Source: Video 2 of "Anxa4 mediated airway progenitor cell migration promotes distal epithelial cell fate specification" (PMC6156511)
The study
The authors film embryonic mouse lungs cultured ex vivo, follow individual airway epithelial progenitor cells during airway bud formation, and test what FGFR2 signalling and its downstream pathway do in their behaviour.

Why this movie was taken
It is the Fgfr2 conditional knockout (label "Fgfr2 cKO"; ShhCreER/+; Fgfr2F/F; Rosa26-mTmG), to be compared with lungs that keep Fgfr2. Tamoxifen was given once at E9.5 and the lung was filmed at E12.5. Green is membrane GFP, switched on in a mosaic of airway epithelial cells by the same Cre that deletes Fgfr2; unlabelled cells and mesenchyme are dark. Single panel: the tip of the first lateral branch of the right caudal lobe (RCd.L1). Two-photon stacks (25 sections, 5 µm apart) every 10 min for 5 h, 31 time points; the printed clock is hours:minutes. How the stack was displayed is not stated, and no scale bar is visible.

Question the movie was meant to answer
How do airway epithelial cells lacking Fgfr2 behave and move in the bud over 5 h, in track, displacement and speed?

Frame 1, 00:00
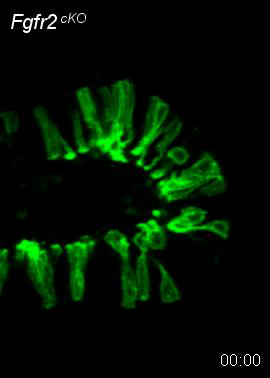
The airway bud is a blind-ended epithelial tube surrounded by mesenchyme, neither of which is fully visible here because only recombined cells carry membrane GFP. Its epithelium is pseudostratified: tall progenitors reach from an apical face on the lumen to a basal face on the matrix, while their nuclei sit at different depths. In such epithelia, nuclei usually shift with the cell cycle and cells round up apically to divide. Mesenchymal FGF10 normally signals through epithelial FGFR2 to support bud outgrowth, progenitor survival and proliferation. The movie asks how cells without the receptor move within this wall; GFP is a proxy for that loss, since Cre must recombine each locus separately.

Three days after tamoxifen, labelled cells still occupy the wall, including the very tip, so presumed FGFR2 loss has not eliminated them all. Most remain elongated and radially aligned around the lumen, with membrane signal concentrated at their apical ends, suggesting that apical-basal organisation persists. Some swell basally above a thin apical process, while others are bulbous near the lumen, probably reflecting different nuclear positions. The rounder apical cells may be approaching or in mitosis, but without a DNA marker, or any motion yet, that remains a guess.

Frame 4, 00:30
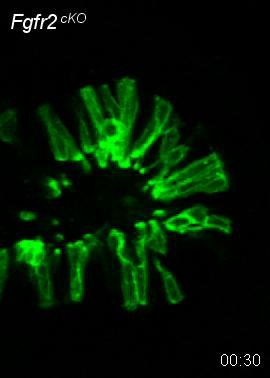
Presumed FGFR2-deficient cells are still moving their bulk along the apical-basal axis while largely keeping their neighbours. The clearest case is in the wall opposite the large apical cluster. A cell swollen beside the lumen at the start forms a thin, bent apical neck by 00:20 while the wall deeper down fills out. Its nucleus has probably shifted basally, as in interkinetic nuclear migration, although overlapping neighbours blur which membrane belongs to whom, and a rounded outline remains beside the neck at the lumen. No division is visible, so its apical swelling need not have marked approaching mitosis.

Near the tip, an isolated rounded outline at mid-height in the wall gains an apical extension by 00:20 and is oval by 00:30. So deep a position argues against mitotic rounding; a column cut crosswise and now tilting into the section is likelier. In the large cluster, a round profile becomes distinct just basal to the crowded apical ends. It may be a cell rounding up or a body entering the section.

Small membrane patches also appear in the lumen toward the bud's stalk. They are probably apical surfaces of the roof or floor, exposed by lumen narrowing or focal drift, rather than cells leaving the wall.

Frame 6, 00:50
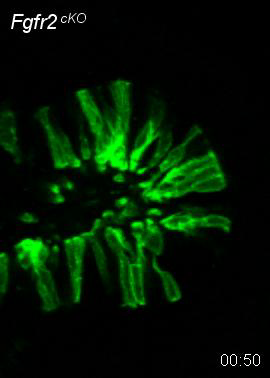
The labelled epithelium near the bud tip is mostly holding its organisation, while more of the roof or floor of the lumen probably enters the optical section. Membrane-GFP patches and a faint rounded profile appear in the lumen within 10 min, and more patches join by 00:50. A slender cell also appears along nearly its full length in the opposite wall, too abruptly for migration. These simultaneous appearances favour tissue tilt, focal drift or lumen narrowing over cells being shed; shedding of the rounded profile cannot be excluded.

The same tilt probably explains the rounded outline near the tip: from 00:40 it shows a basal process, and by 00:50 it is a spindle-shaped cell whose oval body lies at mid-height and whose thin process ends in a foot at the basal edge. The round profile in the large cluster is gone by 00:40. It may have moved apically or left the section, and no daughter pair can be resolved, so mitosis remains unproven. In the opposite wall, a cell near the tip has kept its bulk basal beneath a thin apical process since the start, so such shapes can last at least 50 min. The basal outline shows no clear outward advance, so cell bodies may be shifting without measurable bud growth yet.

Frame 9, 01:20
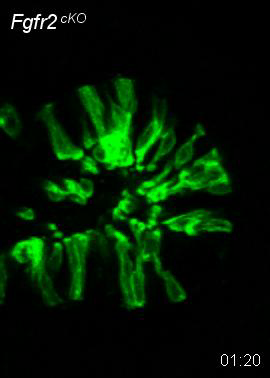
Presumed FGFR2-deficient cells keep reshaping within the wall, with no clear outward advance of the bud. Near the tip, the spindle-shaped cell keeps its oval body at mid-height above a thin basal process with a small foot at the wall's edge; the body fills out slightly but does not travel. Its nucleus probably occupies that swelling. The broad tip group changes faster: between 01:10 and 01:20 its straight outlines become rounded basal profiles above a narrower apical part. Basal nuclear movement could do this, but so could other cells entering the section.

Rounded profiles also sharpen apically, beside the large cluster and in the opposite wall toward the stalk. These may be premitotic cells, though no daughter pair resolves.

Meanwhile, lumenal patches enlarge into outlined bodies, mostly by 01:10, as the slender cell that appeared earlier fades. Both changes strengthen the case for roof or floor cells entering through tilt or drift. The thin-necked basal cell persists, so this shape can be long-lived.

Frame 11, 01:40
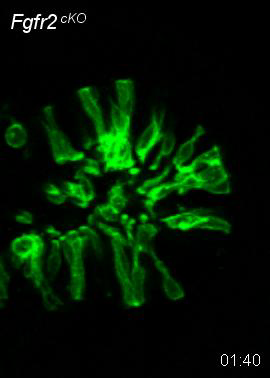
Presumed FGFR2-deficient cells keep shifting bulk in both directions within the wall while the basal outline stays almost put. In the opposite wall near the tip, the swollen body that has lain beside the lumen since the start draws up: its deep, boxy end at 01:20 becomes a small triangle against the lumen by 01:40. Beside it, a slender cell becomes wider basally beneath a thin neck. These opposite shifts fit unsynchronised nuclear migration, although overlapping membranes make ownership uncertain. The thin-necked cell stays basal, and the tip group keeps its broad basal profiles, making a brief focal fluctuation less likely there.

Toward the stalk, an irregular profile in the same wall as the large cluster becomes a smooth ring by 01:30. This could be mitotic rounding, or a columnar cell cut crosswise. The apical ring in the opposite wall persists without dividing, while the one beside the large cluster fades by 01:40 without visible daughters.

Lumenal outlines spread and meet the opposite wall's apical ends, still best explained by roof or floor cells entering the section.

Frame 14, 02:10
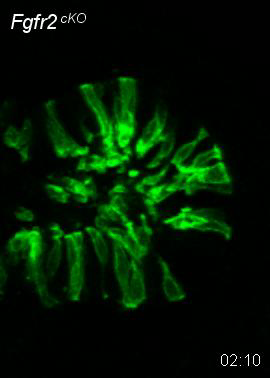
Presumed FGFR2-deficient cells keep changing shape while anchored in the wall, and two rounded profiles end their round phase. The ring toward the stalk shrinks by 01:50 and is an irregular, side-by-side pair of profiles by 02:10. The long-lived apical ring in the opposite wall also loses its outline, leaving a smaller rounded profile beside a bright column. Both fit cells dividing or re-elongating after rounding, but no separating daughters can be followed, and their near-simultaneous change could reflect a focal shift.

In the large cluster, the dense apical mass opens into two distinct columns, probably because overlapping cells moved or left the section. In the opposite wall, a slender cell now shows a spindle-shaped body near the lumen and a thread reaching basally, while its neighbour toward the tip holds a basal teardrop. This supports unsynchronised nuclear positions. The thin-necked cell's neck shortens from view, perhaps tilting out of plane rather than detaching apically. The area enclosed by the cells' basal ends is now about 6% larger than at the start, the first hint that the bud's outline is enlarging.

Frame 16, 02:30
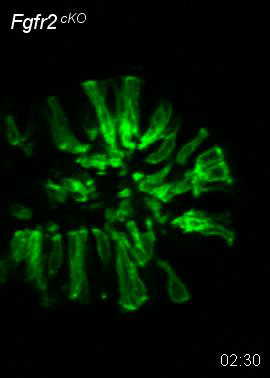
Presumed FGFR2-deficient cells keep remodelling while the bud's basal outline slowly enlarges. The area within their basal ends is about 9% above the start. Near the tip, one cell holds an oval body at mid-height at 02:20; by 02:30 that body lengthens and its basal shaft begins to thicken, so bulk is probably spreading basally. In the opposite wall, the spindle-shaped cell remains apical while its basal thread fades, but a spot persists at the wall's edge, perhaps its basal foot.

The thin-necked cell again shows a long, bent apical neck, supporting tilt over detachment. Lumenal outlines shrink to patches, consistent with roof or floor cells leaving the section or the lumen widening.

Toward the stalk, the side-by-side pair becomes one ring, then an elongated body with a faint neighbour. This fits re-elongation but weakens division. In the opposite wall, the small rounded profile now forms a broad column beside its neighbour; sisterhood is unproven.

The large cluster's apical mass refills at 02:20 and reopens, so its earlier opening was probably largely changing overlap or focus.

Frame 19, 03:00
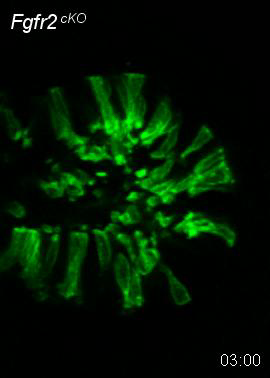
Presumed FGFR2-deficient cells continue to move bulk both ways along their own axes. The clearest case is the cell near the tip whose body lay at mid-height at 02:20: its apical part thins by 02:40, and by 02:50 it is widest basally and tapers toward the lumen. The shift takes only about 30 min and reverses the cell's shape in a single direction, which probably reflects basal nuclear movement. In the opposite wall, a broad-based group narrows basally as an oval body emerges at mid-height by 03:00, suggesting apical movement or separation of overlapping cells. The thin-necked cell stays basal.

The tip group's boxy basal profiles straighten into long, tapering outlines, partly reversing their earlier rounding. Beside the thin-necked cell's apical end, a rounded profile appears at 02:40 and persists, perhaps premitotic rounding. Toward the stalk, the former ring is a slender body with bright apical spots, favouring re-elongation without resolved daughters.

The basal edge of the large-cluster wall shifts slightly outward while the opposite edge stays in place. Drift of the whole bud would carry both, so the bud is probably widening a little, by growth or by flattening of the explant.

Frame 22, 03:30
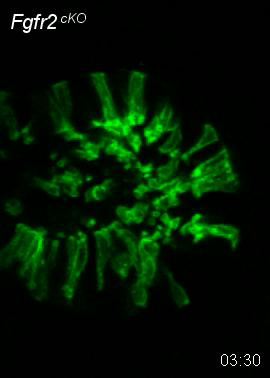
Presumed FGFR2-deficient cells keep reshaping within the wall, most visibly opposite the large cluster. There, the mid-height oval body becomes nearly round by 03:10, lying slightly more apically. It then blurs to an irregular patch by 03:30 as its neighbour's basal outline separates from it. Apical nuclear movement could start this, but the later fading means the cell may have left focus. A cell toward the stalk lengthens into a thin basal process, probably because its basal process tilts into view.

The rounded profile beside the thin-necked cell's apical end becomes elongated by 03:20, then two outlines lie one above the other by 03:30. This could be division or overlapping cells; the apical-basal stacking does not establish sisterhood. The thin-necked cell stays basal but dims.

A lumenal body appears at 03:10, blurs and returns as a ring, favouring a focal shift. The tip's basal edge moves slightly outward while stalkward cells opposite hardly move, so the bud is lengthening relative to its stalk rather than simply drifting; growth and explant flattening remain possible.

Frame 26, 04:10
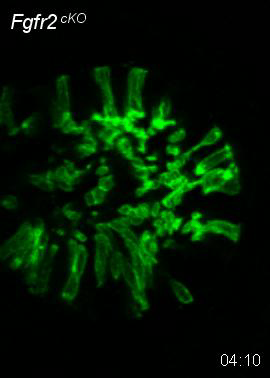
Presumed FGFR2-deficient cells are still concentrating their bulk basally while keeping slender links toward the lumen. The cell near the tip that became basal earlier is now a compact basal teardrop, and its apical process lengthens in view. Its nucleus has probably settled basally, although tilt may reveal more of the process. The thin-necked cell also stays basal: its body fades by 04:00 and returns as an oval without a visible neck, which favours a focal shift over detachment.

In the opposite wall, the deeper of the stacked outlines merges into long, parallel columns by 03:50, while the apical one stays rounded beside the lumen through 04:10. They behave as separate overlapping cells, which weakens my suggestion of division; the apical one could be premitotic, but no daughters resolve. Between that wall and the tip, small outlines resolve at 04:10, probably cells cut crosswise. The lumenal ring extends into a chain of adjoining profiles; division is possible, but roof or floor cells entering the section are likelier.

The large-cluster wall's basal edge shifts outward, and the most stalkward cells opposite shift the same way, so some drift is present. Other cells opposite do not follow, and the outline still enlarges by about 2%.

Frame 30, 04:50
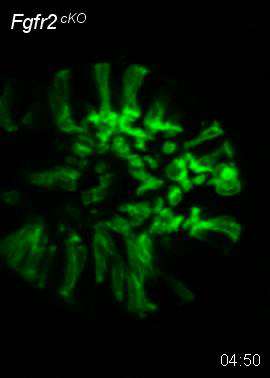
Presumed FGFR2-deficient cells near the tip are now changing shape at both ends of the wall. The teardrop cell keeps its body basal but becomes slimmer and longer by 04:50, with a slightly thicker shaft; any apical spread is small. Its link to the apical mass is no longer visible, more likely because of tilt than detachment. Beside it, a boxy tip profile gathers from 04:20 into compact, rounded basal bodies. Basal nuclear movement could do this, as could overlap.

In the opposite wall, a body that had blurred at 03:30 is distinct again as an oval at mid-height and extends toward the basal edge by 04:50, so leaving focus probably explains its earlier fading. Nearer the lumen, an oval outline emerges from the crowded apical mass by 04:40 and is rounder by 04:50. A bright apical column shortens to a separate oval. Either could be premitotic rounding, but the whole field blurs at 04:50, making a focal shift a strong alternative, and no daughters resolve.

The thin-necked cell's neck returns at 04:20, weakening detachment, before the cell fades again. The large-cluster wall shifts slightly outward, while the tip and stalkward cells opposite move the same way, so most of this interval's shift is drift.

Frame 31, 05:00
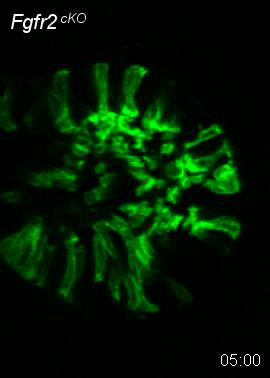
Presumed FGFR2-deficient cells end the movie still elongated and anchored in the wall, and the last 10 minutes weaken two recent readings. The oval near the lumen that looked premitotic fades to a dim patch beside bright apical membrane, and the separate apical oval becomes irregular. With no daughters resolved, a focal change explains both better than mitosis. The compact tip bodies also merge back into a broader, boxy outline, so overlap or focus probably contributed to their rounding. The former teardrop cell, sharper now, has a long, narrow body that still lies mainly in the basal half of the wall. Beside it, a cell's shaft is traceable almost to the basal edge, probably because it has come into focus.

Over 5 h, labelled cells shifted bulk within the wall while the bud outline enlarged: the area within their basal ends grew by about a fifth, mostly after 02:00, and spans between opposite walls widened by 9 to 14%. Drift alone cannot stretch the bud, so growth or flattening of the explant contributed. If these cells lack FGFR2, its loss abolishes neither such shape changes nor this enlargement of the mosaic bud. Whether it alters cell speed or displacement requires tracking against Fgfr2-retaining lungs.

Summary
The airway bud tip is a blind-ended pseudostratified epithelial tube. Its tall progenitors span from lumen to basal matrix, normally receiving mesenchymal FGF10 through FGFR2 (PMC6315180). Here membrane GFP marks recombined, presumably FGFR2-deficient cells. From 00:00 to 05:00 they stayed radially aligned, including at the tip, and shifted bulk along their apical-basal axes without synchrony. The clearest case, near the tip, kept its body at mid-height until 02:20, moved it basally by 02:50 and held it there to 05:00, slimming late. Interkinetic nuclear migration is the likely cause; in neural epithelia nuclei move basally in G1 and apically in G2 (PMC4309187). A thin-necked cell in the opposite wall kept its body basal throughout. Several cells rounded near the lumen, but no daughter pair was resolved.

The bud enlarged. The area within the labelled cells' basal ends grew by about 20%, mostly after 02:00, and spans between opposite walls widened by 9 to 14%. Some drift and slight rotation are mixed in, but drift cannot stretch the outline; growth or explant flattening must contribute. Outlines filling the lumen are probably roof or floor cells entering view, and the lumen fills similarly in the study's other control movie.

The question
Partly answered. Labelled cells, presumably lacking FGFR2, remain motile: they shift bulk both apically and basally while largely keeping their places in the wall. The near-tip cell moved its body in about 30 min, whereas the thin-necked cell held its position, so individual cells differ. Basal ends at the tip moved outward with the bud rather than exchanging order visibly. Cell speed, track length and displacement are not measured here: there is no scale bar, nuclear marker or track, and drift is uncorrected.

The companion movies give context. The wild-type and control buds widened by about 12% and 15% at the tip, against about 9% here, and became broad and two-lobed, while this bud stayed a single dome. Their buds were already broader at the start and each movie is one lung, so this cannot be assigned to FGFR2 loss. Deletion also needs confirming in labelled cells.

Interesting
1. The thin-necked cell keeps a basal body for as long as it is visible, about 5 h with late fading, while its neighbours shift. It could be in a long interphase or out of cycle. Two cells in the wild-type movie also keep basal bodies for 5 h, so lack of FGFR2 is not needed to explain it. Confidence is high for the basal position, low for the cause. A FUCCI cell-cycle reporter with a nuclear marker, in control and mutant lungs, would test this.

2. Labelled cells still occupy the very tip at 05:00. In kidney chimeras, Ret-deficient cells are excluded from the ureteric bud branches (PMC4760680), so this bud may tolerate receptor-deficient cells, or receptor protein may persist. Yet labelled cells are visibly sparser here than in the wild-type and control movies, which could mean partial loss or weaker recombination. Confidence is high for occupancy, low for the explanation. FGFR2 and phospho-ERK staining, plus counting labelled cells at tip and stalk against controls, would help.

3. Stalkward cells opposite the large cluster spread into a basally broad fan by 05:00. This could reflect basal expansion as the bud enlarges and its wall bends, or merely tilt or additional cells entering the section. Confidence is low to moderate. Three-dimensional segmentation of apical and basal areas, with drift correction, would separate these.

